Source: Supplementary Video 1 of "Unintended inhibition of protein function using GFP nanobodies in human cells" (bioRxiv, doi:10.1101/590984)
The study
The authors build "dongles", GFP-binding nanobodies fused to FKBP domains, and test whether they add new functions to GFP-tagged proteins in genome-edited human cells.

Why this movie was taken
It tests the dongle on an endogenous protein. The cells are living SK-MEL-2 hDNM2 EN-all cells, in which both alleles of dynamin-2 are tagged with GFP. They were transfected to co-express MitoTrap (mCherry-FRB targeted to mitochondria) and a dongle with three FKBP domains; not every cell need be transfected. The dongle itself is not fluorescent. Rapamycin, which can link FKBP to FRB, is added at 200 nM at 10 s. Left panel: dynamin-2-GFP (grey). Middle: MitoTrap (grey), marking mitochondria. Right: merge, dynamin-2-GFP green, MitoTrap red, overlap yellow. Spinning disc confocal, 100x objective, 37 °C; 120 frames, printed clock 0 to 119 s, so about 1 s apart. Scale bar 10 µm.

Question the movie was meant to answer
Does the distribution of dynamin-2-GFP relative to MitoTrap change after rapamycin is added, and if so, how soon, where and in which cells?

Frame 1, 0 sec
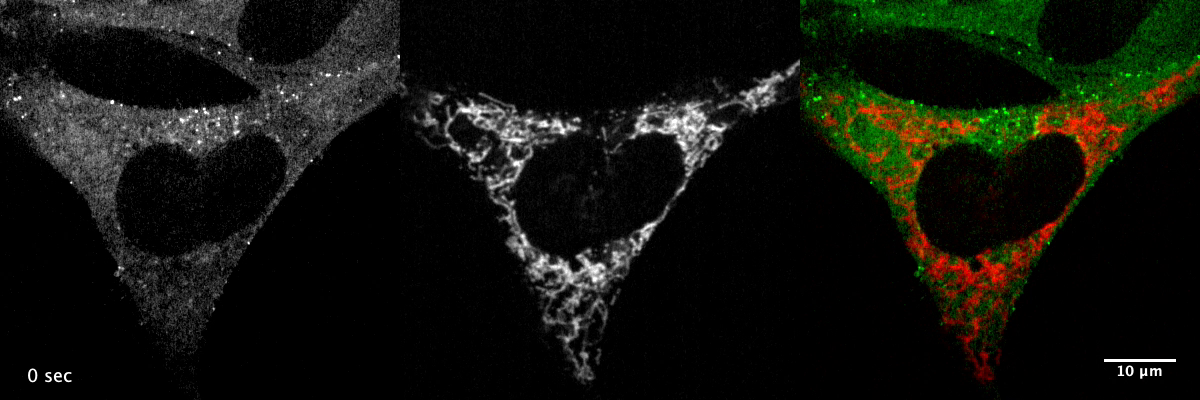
Dynamin-2 is resting in its normal places, a large soluble pool plus membrane-bound clusters, and nothing yet ties it to mitochondria. From other work, this GTPase cycles between cytosol and membranes, assembling into collars around the necks of clathrin-coated pits and pinching off vesicles; it also acts at the Golgi and endosomes. Here dynamin-2-GFP fills the cytoplasm diffusely, is largely excluded from the nucleus, and forms bright puncta. Those along cell edges are probably endocytic sites, while the group beside the nuclear notch may be on Golgi or endosomal membranes, or on pits at the cell surface above or below.

The central, triangular cell expresses MitoTrap, which outlines a tubular mitochondrial network packed around the nucleus and into the cell's extensions. Its neighbour across the gap contains dynamin-2-GFP but no detectable MitoTrap, so it serves as an internal control.

The nanobody should already hold the invisible dongle on dynamin-2-GFP, if this cell expresses it. Rapamycin, due at 10 s, would then bridge the dongle's FKBP domains to FRB on the mitochondria. Before the drug, dynamin-2-GFP does not trace the mitochondrial tubules, so any later match to that pattern would report recruitment from the cytosol, the puncta, or both.

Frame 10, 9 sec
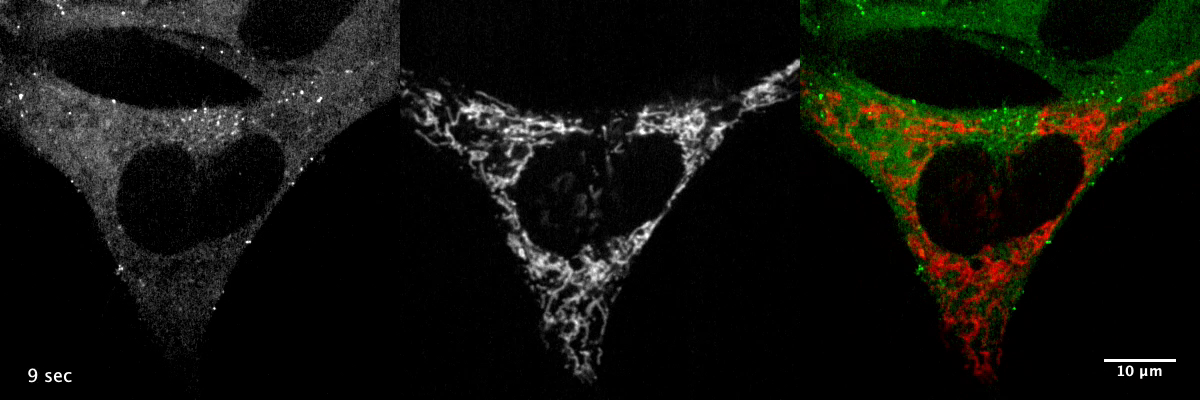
Dynamin-2 stays in its resting distribution through this interval, giving a pre-drug baseline just before rapamycin arrives. Even if the dongle is already on dynamin-2-GFP and FRB on the mitochondria, nothing yet joins them: at 9 s the GFP still forms a diffuse cytosolic pool with discrete puncta, and none of it traces the MitoTrap tubules. The MitoTrap-negative neighbour shows the same pattern.

The mitochondria shift modestly, and thin tubules in the neck of the side extension appear to rearrange within seconds. Motor-driven transport probably contributes. However, faint mitochondria also emerge across the nuclear area, most clearly at 9 s, and probably lie above or below the nucleus, so a slight focus change explains part of this. It could also account for the crisper dynamin-2 puncta along the cell edges, which therefore cannot be read as new endocytic sites. Real turnover at pits is likely too, since dynamin bursts elsewhere last seconds to tens of seconds, but individual scissions cannot be identified here.

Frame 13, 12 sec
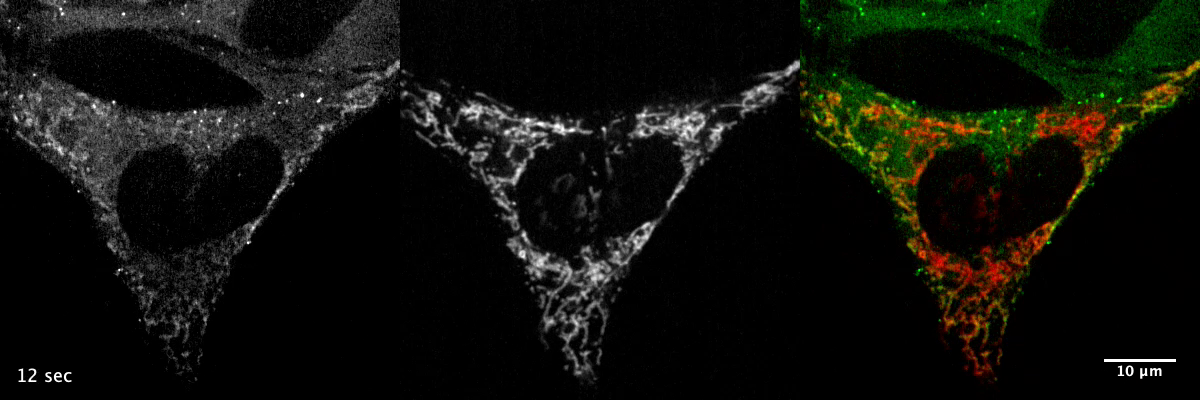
Dynamin-2 is being captured on mitochondria almost as soon as rapamycin arrives. At 10 s the GFP is still mostly diffuse but already begins to follow MitoTrap at the lower tip and outer edge, where a first thin tubule can be traced; by 11 s tubules in the extensions stand out, and by 12 s the match there is clear. This implies that the cell expresses the dongle and that rapamycin is now joining its FKBP domains to FRB. In other cells, adaptor complexes rerouted the same way also reach mitochondria within seconds (PMC2845799).

Capture begins at the periphery: mitochondria in the extensions and along the outer cell margins load first, while those deep around the nucleus, notably beside the gap-facing side and at the base of the side extension, remain mostly unloaded. Rapamycin probably enters across the whole surface but fills thin regions sooner, with FKBP binding slowing its inward spread. Lower cytosolic haze also makes tubules easier to see there.

The diffuse pool thins between the loaded tubules while many puncta persist, so soluble dynamin-2 is probably the main early source. The MitoTrap-negative neighbour dims slightly but stays diffuse, arguing against a general drug or focus effect.

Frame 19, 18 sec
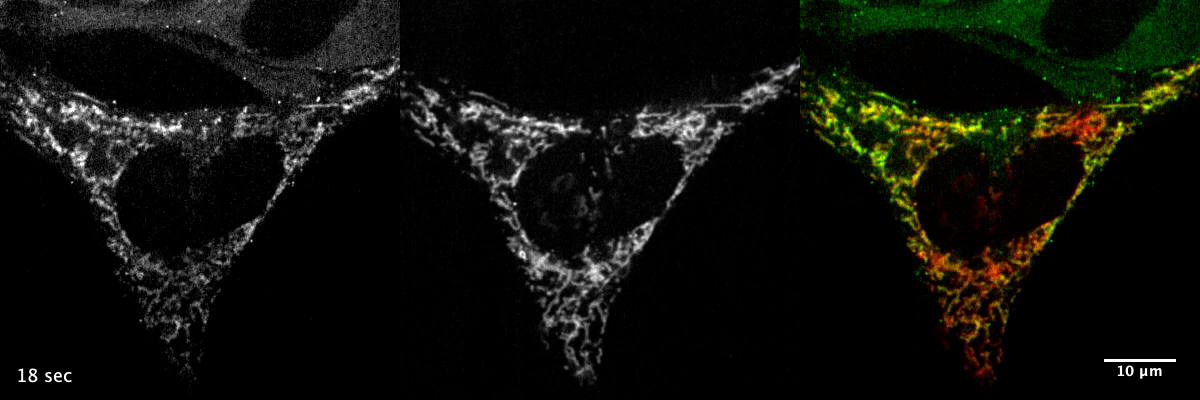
Mitochondria now take up most of the soluble dynamin-2, and capture sweeps from the cell margins to the nucleus within a few seconds. Tubules in the extensions reach half their fast-phase load at about 11 to 12 s and level off by about 14 to 15 s. Those hugging the nucleus and gap-facing side are traceable from about 13 s and half loaded by 12 to 13 s, and the dense cluster at the base of the side extension follows at about 14 s. By 17 to 18 s change is slowing as the haze between tubules has fallen by about 60%, probably because little free dynamin-2 remains.

Loading is uneven: the cluster at the base of the side extension and parts of the lower network stay MitoTrap-dominated. Early-loading mitochondria may have depleted the shared pool, with local drug arrival and FRB abundance also contributing. Dynamin-2 is tetrameric, so several dongles per complex should make capture tight.

Many puncta near the nuclear notch fade, though some at the edges persist. Dynamin-2 may be pulled off directly, or normal turnover may go unreplenished once the cytosol empties. The MitoTrap-negative neighbour dims by only about a fifth and keeps its diffuse pool and puncta, so bleaching or a focus shift explains little of the loss.

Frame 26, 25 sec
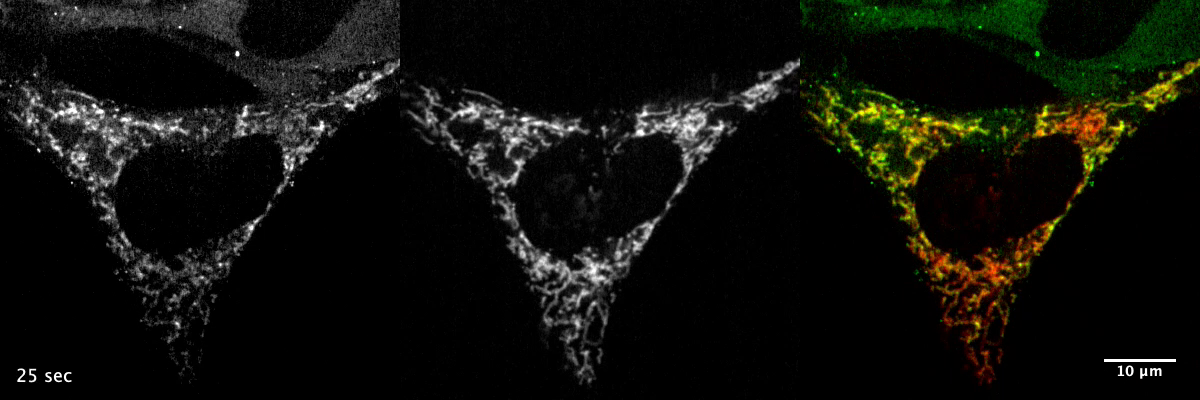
Capture has passed its fast phase: dynamin-2 now stays on the mitochondria, with only a slow tail of further loading. Between 18 and 25 s the GFP keeps matching the MitoTrap tubules, and those in the extensions are level. The dense cluster at the base of the side extension gains a little signal relative to its MitoTrap but remains MitoTrap-dominated, as does much of the lower network. The early imbalance therefore narrows only slightly, which suggests that captured dynamin-2 seldom lets go and that little soluble protein remains to load the late mitochondria. Multiple FKBP domains on a tetrameric target would favour such retention.

Beside the nuclear notch, more of the original puncta dim and weak haze persists. Many specks now visible there coincide with small MitoTrap-positive bodies, probably short mitochondria that have been loaded, so they are not escapees. Scattered edge puncta without MitoTrap remain, so some membrane-bound dynamin-2 probably resists or escapes capture.

The MitoTrap-negative neighbour stays diffuse. A dynamin-2 punctum emerges near its gap-facing edge at about 20 to 21 s and grows very bright by 23 to 25 s, possibly assembly at an endocytic site, though a vesicle entering focus would look similar.

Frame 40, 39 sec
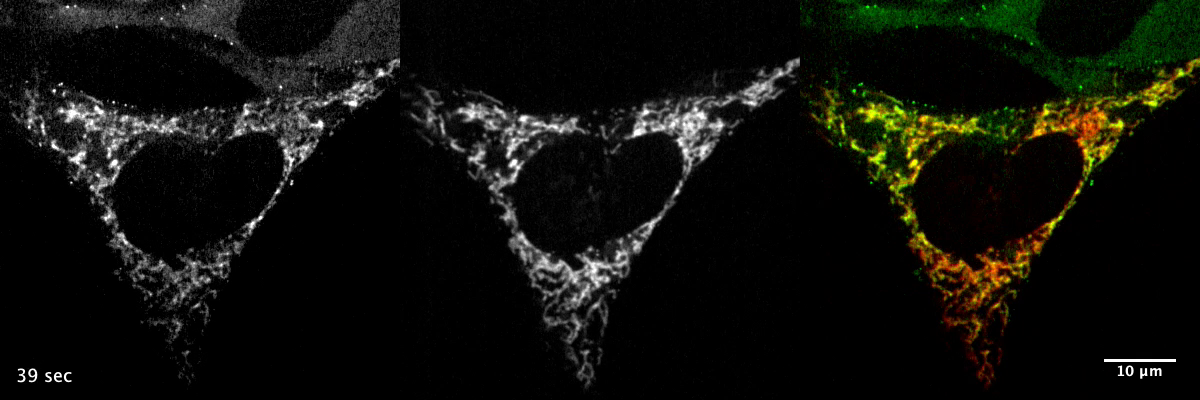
Dynamin-2 remains locked on mitochondria, and its pattern now changes mainly because the mitochondria themselves move. In the MitoTrap cell, tubules bend and shift with their GFP still attached. The cluster at the base of the side extension and much of the lower network remain MitoTrap-dominated, but both gain dynamin-2 relative to MitoTrap while the extensions change little, so slow capture or exchange is still favouring the late loaders. MitoTrap does not fade over the interval, so mCherry bleaching does not explain the gain.

Some dynamin-2 still escapes. One bright punctum on the outer edge persists until about 32 s and is gone by 34 s, another nearby lasts throughout, and a row of MitoTrap-free puncta along the gap-facing edge emerges from about 29 s and brightens. This suggests that some endocytic sites still hold or recruit dynamin-2, although fading mitochondrial signal over the nucleus suggests focus drift contributes.

In the MitoTrap-negative neighbour, the bright punctum near the gap-facing edge shrinks from about 29 s, stays visible to about 35 s and is then lost, a life of roughly 15 s. That is compatible with normal dynamin turnover or a vesicle leaving focus. Its cytosol stays diffuse.

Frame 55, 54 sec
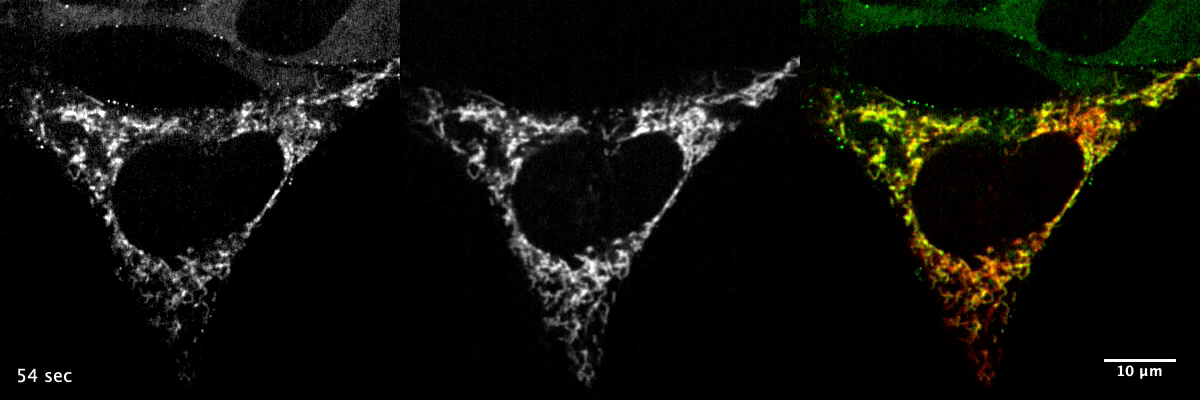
Dynamin-2 capture is near a plateau in the extensions: the GFP stays on the mitochondria and moves with them, with no sign of release. Thin dynamin-coated tubules beside the nuclear notch change shape, clearest at 46 to 49 s, as mitochondria remodel there. The cluster at the base of the side extension and the lower network remain MitoTrap-dominated but keep gaining GFP slowly, so the uneven load is closing by small steps. Residual soluble dynamin-2 could still be binding, or loaded and unloaded mitochondria could be mixing.

A minority of dynamin-2 still resists capture. A short row of puncta on the gap-facing edge brightens and a close pair on the outer edge beside the nucleus persists throughout, neither matching MitoTrap. At more than 40 s after rapamycin, these are probably endocytic sites where assembled dynamin is held by its membrane partners or beyond mitochondrial reach. Their persistence could mean slow turnover or stalled scission, but repeated assembly at the same sites would look similar.

The MitoTrap-negative neighbour fades gradually, as bleaching would do, but keeps its diffuse pool and puncta, so the redistribution remains specific to the MitoTrap-expressing cell.

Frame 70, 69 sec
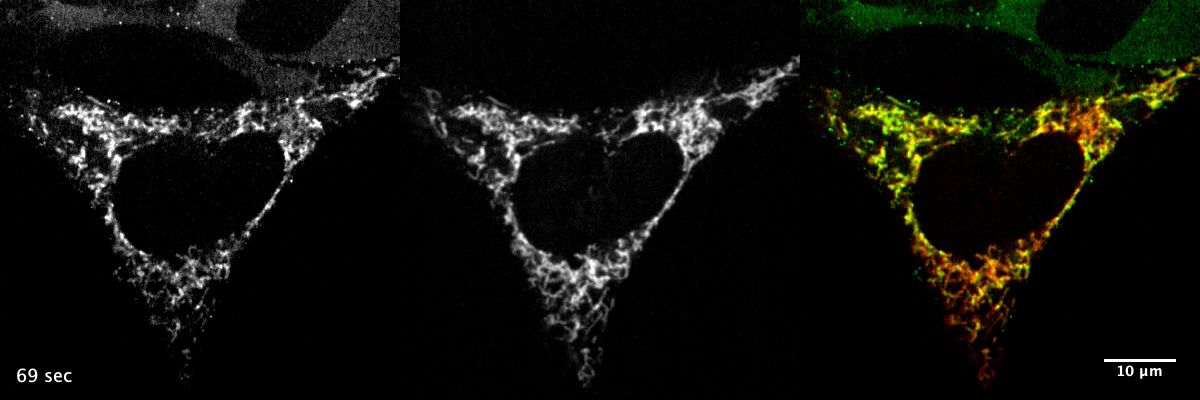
Dynamin-2 stays locked on the mitochondria, and the interval adds only a little further capture. The GFP follows MitoTrap tubules as they bend and slide, including a thin tubule along the nuclear margin that becomes clearer by 65 to 69 s, through movement or a small focus shift. The cluster at the base of the side extension and the lower network are still MitoTrap-dominated but continue to gain GFP slowly, nearly a minute after rapamycin, so the late mitochondria are not permanently excluded.

The membrane-bound minority now shrinks. The row of puncta on the gap-facing edge dwindles from about five at 54 s to one bright spot and two fainter ones by 69 s, while a straight, dynamin-coated mitochondrial tubule stays visible beside it. On the opposite outer edge, one member of the pair fades at about 57 to 60 s and the other stays bright. These sites probably finish or lose their dynamin and are poorly resupplied from the depleted cytosol, though focus drift could hide some. Neighbouring sites fade at different times, so loss is site by site and not a single collapse.

The MitoTrap-negative neighbour remains diffuse with edge puncta.

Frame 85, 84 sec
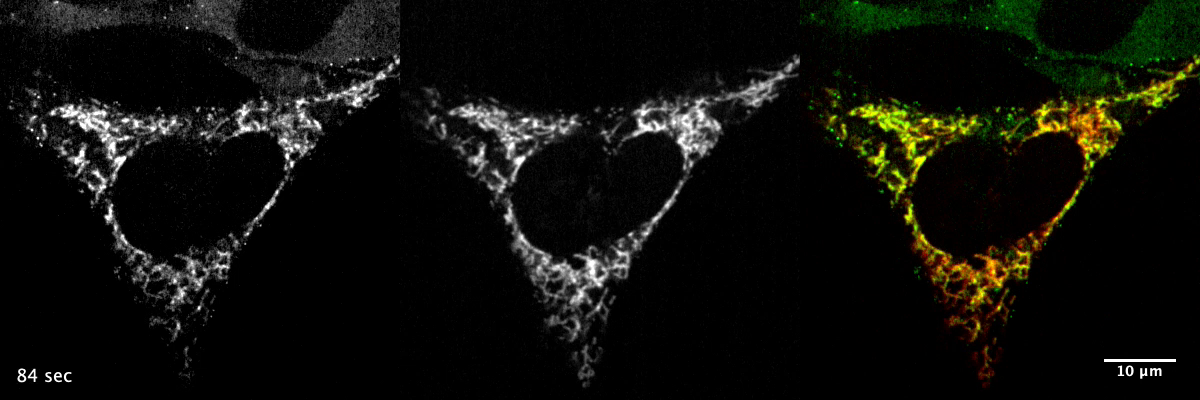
Dynamin-2 remains held on the mitochondria more than 70 s after rapamycin, with no visible release. Tubules beside the nuclear notch bend and thin while keeping their GFP, and the network in the opposite extension shifts with its dynamin-2 attached. The cluster at the base of the side extension and the lower tubules are better balanced with MitoTrap by 84 s, although both still lag. MitoTrap itself holds its brightness, so this is more likely slow further loading or exchange than mCherry bleaching.

The uncaptured minority keeps changing. The brightest gap-edge punctum at 69 s is lost by about 75 s, while smaller ones remain along that edge. The single spot left on the outer edge stays bright to about 78 s and dims to a faint remnant by 80 to 84 s. These sites are probably losing dynamin without full replacement, although slight focus drift could contribute. Beside the notch, most dynamin-rich specks sit on small MitoTrap-positive bodies, so they are probably short or cross-cut mitochondria carrying captured dynamin-2; only a few lack MitoTrap and may be surface, Golgi or endosomal sites.

The MitoTrap-negative neighbour keeps its diffuse pool and edge puncta.

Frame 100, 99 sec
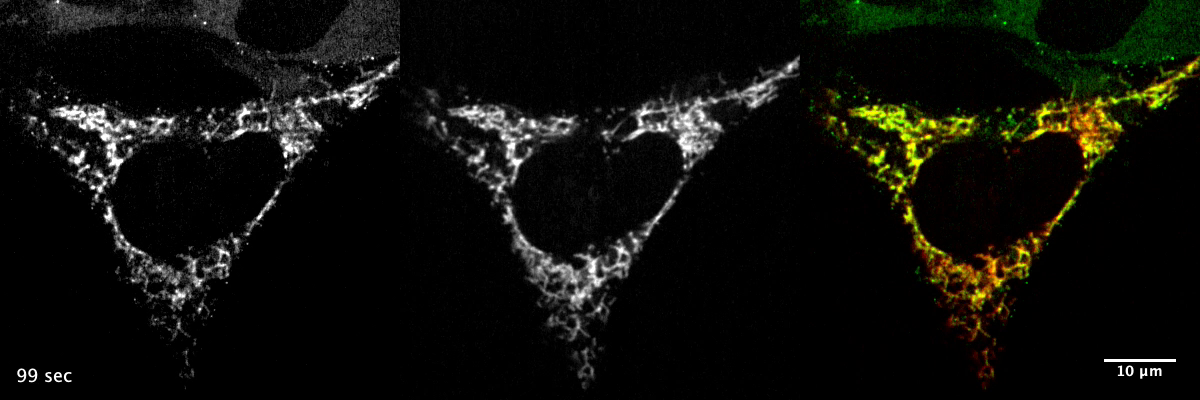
Dynamin-2 stays anchored on mitochondria nearly 90 s after rapamycin, and the system is changing only slowly. The GFP follows MitoTrap as tubules bend beside the nucleus, loops in the lower network change shape, and the tip of the network along the gap-facing side sharpens into a compact, branched end by 99 s. The cluster at the base of the side extension still lags, and its load barely changes in this interval.

The mitochondria remain mostly tubular and mobile. The network reaches less far toward the outer margin of the opposite extension and into the lower tip than it did soon after the drug, by slow retraction or a focus change, but it has not broken into more pieces. Dynamin-2 is a membrane-scission GTPase, yet in other cells mitochondria divide without it (PMC6286342). Its capture here causes no obvious fragmentation on this timescale, so tethering through the dongle probably does not assemble it into constricting collars, though single divisions could be missed.

Specks near the notch mostly coincide with small MitoTrap-positive bodies. Away from mitochondria, small puncta persist at cell edges, including one on the gap-facing edge visible throughout, so a minority of dynamin-2 still escapes capture. The MitoTrap-negative neighbour keeps its diffuse pool and edge puncta.

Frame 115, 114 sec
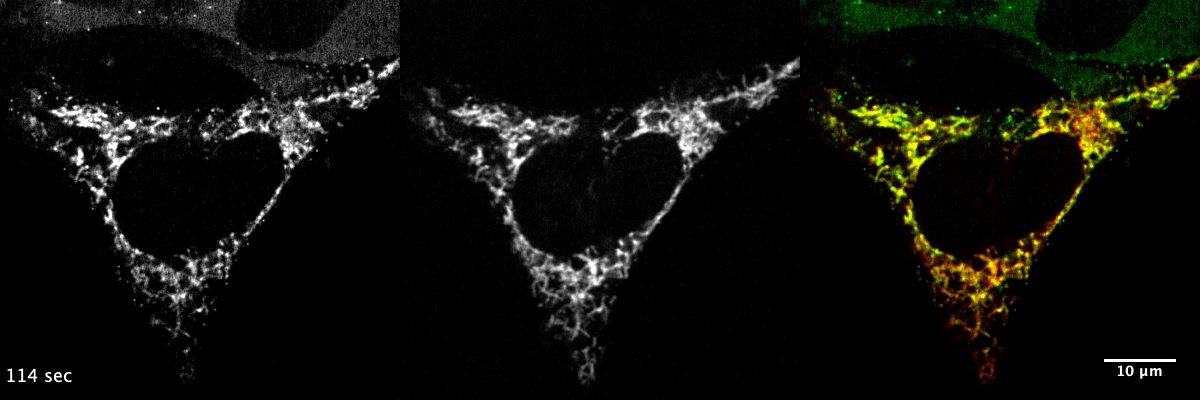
Dynamin-2 stays anchored on mitochondria more than 100 s after rapamycin, with only slow change. The GFP keeps following MitoTrap as the mitochondria remodel: the loop beside the nuclear notch persists but changes shape, and the box-like loop below the nucleus distorts as its upper window narrows from about 108 s, yet stays traceable. The cluster at the base of the side extension is still the most MitoTrap-dominated part near the nucleus, but it has gained enough GFP that its shortfall against the opposite extension is roughly half what it was at 18 s. The uneven load set in the first seconds is therefore being slowly evened, by continued capture, by exchange, or by mixing of mitochondria, which these frames cannot separate.

A small fraction of dynamin-2 remains off the mitochondria. One compact punctum on the gap-facing edge lasts through the whole interval in nearly the same place, longer than the dynamin burst of about 2 s seen at single endocytic events in other cells (PMC2409078). It may be a stalled or repeatedly used site. Most specks near the notch lie on small MitoTrap-positive bodies.

The MitoTrap-negative neighbour keeps its diffuse pool and edge puncta in the same drug, so the relocation still depends on the mitochondrial anchor.

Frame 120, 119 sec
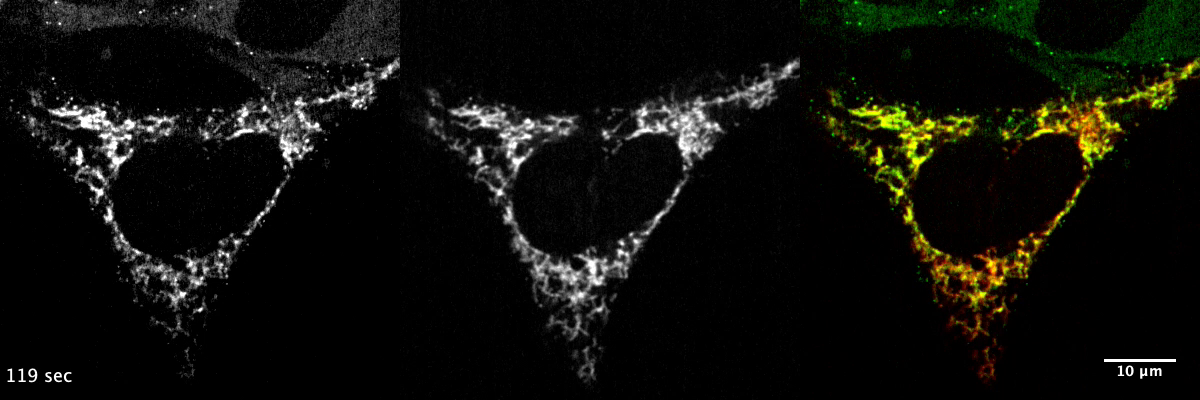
Dynamin-2 ends the movie still anchored on mitochondria, with no visible release about 109 s after rapamycin. The tubule lining the nuclear notch straightens while keeping its GFP. The cluster at the base of the side extension still carries less dynamin-2 per MitoTrap than the extensions, though the difference has narrowed since the first seconds.

The compact punctum on the gap-facing edge dims slightly at 118 to 119 s but is still there, in the same place, in the last frame. It lies off the mitochondria and has outlasted the punctum of roughly 15 s seen earlier in the neighbour, so it is probably a stalled, slow or repeatedly used endocytic site. A few other edge puncta also remain uncaptured, whereas most specks near the notch sit on small MitoTrap-positive bodies.

The MitoTrap-negative neighbour is dimmer by about a quarter but keeps its diffuse pool and puncta. Relocation therefore began at about 10 s, essentially with the drug, emptied most of the cytosol within about 10 s, continued as a slow tail, and occurred only in the MitoTrap cell. The movie does not test whether the trapped dynamin-2 is still active or whether endocytosis is impaired.

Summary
Dynamin-2, a membrane-scission GTPase, starts as a large cytosolic pool plus membrane-bound puncta, and from 0 to 9 s it does not visibly trace mitochondria. The nanobody presumably carries the invisible dongle on dynamin-2-GFP, and rapamycin, added at 10 s, joins its FKBP domains to FRB on mitochondria. In the MitoTrap-expressing cell, dynamin-2 begins to follow the most peripheral tubules in the 10 s frame, stands out in the extensions at 11 s and matches clearly by 12 s. Half of the fast capture is reached at about 11 to 12 s in the extensions, 12 to 13 s around the nucleus and about 14 s in the cluster at the base of the side extension. By 17 to 18 s capture slows and the cytosolic haze has fallen by about 60%, so the soluble pool is probably the main source. A slow tail then continues to 119 s, narrowing an initially uneven load. Dynamin-2 moves with the remodelling mitochondria without visible release. Some edge puncta remain uncaptured, though several fade later. The MitoTrap-negative neighbour fades by about a quarter but keeps its diffuse pool and puncta throughout.

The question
Yes: dynamin-2-GFP relocates to mitochondria, and the movie answers this clearly for the one MitoTrap-expressing cell in view. It is off mitochondria at 0 s, begins to appear on them at 10 to 11 s, and is largely captured by 18 s, first in the extensions and outer margins, then around the nucleus. Frames at 54, 84 and 119 s show retention. The MitoTrap-negative neighbour shows only gradual dimming, which argues against a general drug, focus or bleaching effect. A small focus shift around 8 to 9 s and one frame per second limit the onset to about a second. The answer is partial on mechanism: the neighbour may lack the dongle too, no vehicle control is shown, and neither dynamin activity nor endocytosis is measured.

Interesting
First, mitochondria load unequally, and the imbalance narrows slowly: the cluster at the base of the side extension carries about 40% of the GFP per MitoTrap of the opposite extension at 18 s and nearly 70% by 114 s, without MitoTrap fading. Early-loading mitochondria may deplete the shared pool, and the late ones then catch up by slow capture, exchange or mixing. The pattern is fairly certain, the cause less so. Bleaching GFP on one mitochondrion, or uncaging rapamycin locally, would test exchange and drug arrival.

Second, some dynamin-2 edge puncta outlast the fast capture; one on the gap-facing edge stays in place from at least 84 s to the end, against roughly 15 s for a punctum in the neighbour. They may be endocytic sites where membrane partners hold dynamin or scission stalls. Confidence is moderate to low because focus varies. Most later specks beside the nuclear notch, by contrast, lie on small MitoTrap-positive bodies and so are probably captured protein. Imaging clathrin by TIRF alongside transferrin uptake would distinguish stalled from productive sites.

Third, mitochondria stay largely tubular, with no rise in the number of separate pieces, despite heavy dynamin-2 loading, so tethering probably does not form constricting collars. Dynamin-2 is dispensable for mitochondrial division in other cells (PMC6286342). Confidence is moderate over this short period. Longer imaging with fission counts, with and without Drp1, would test it.

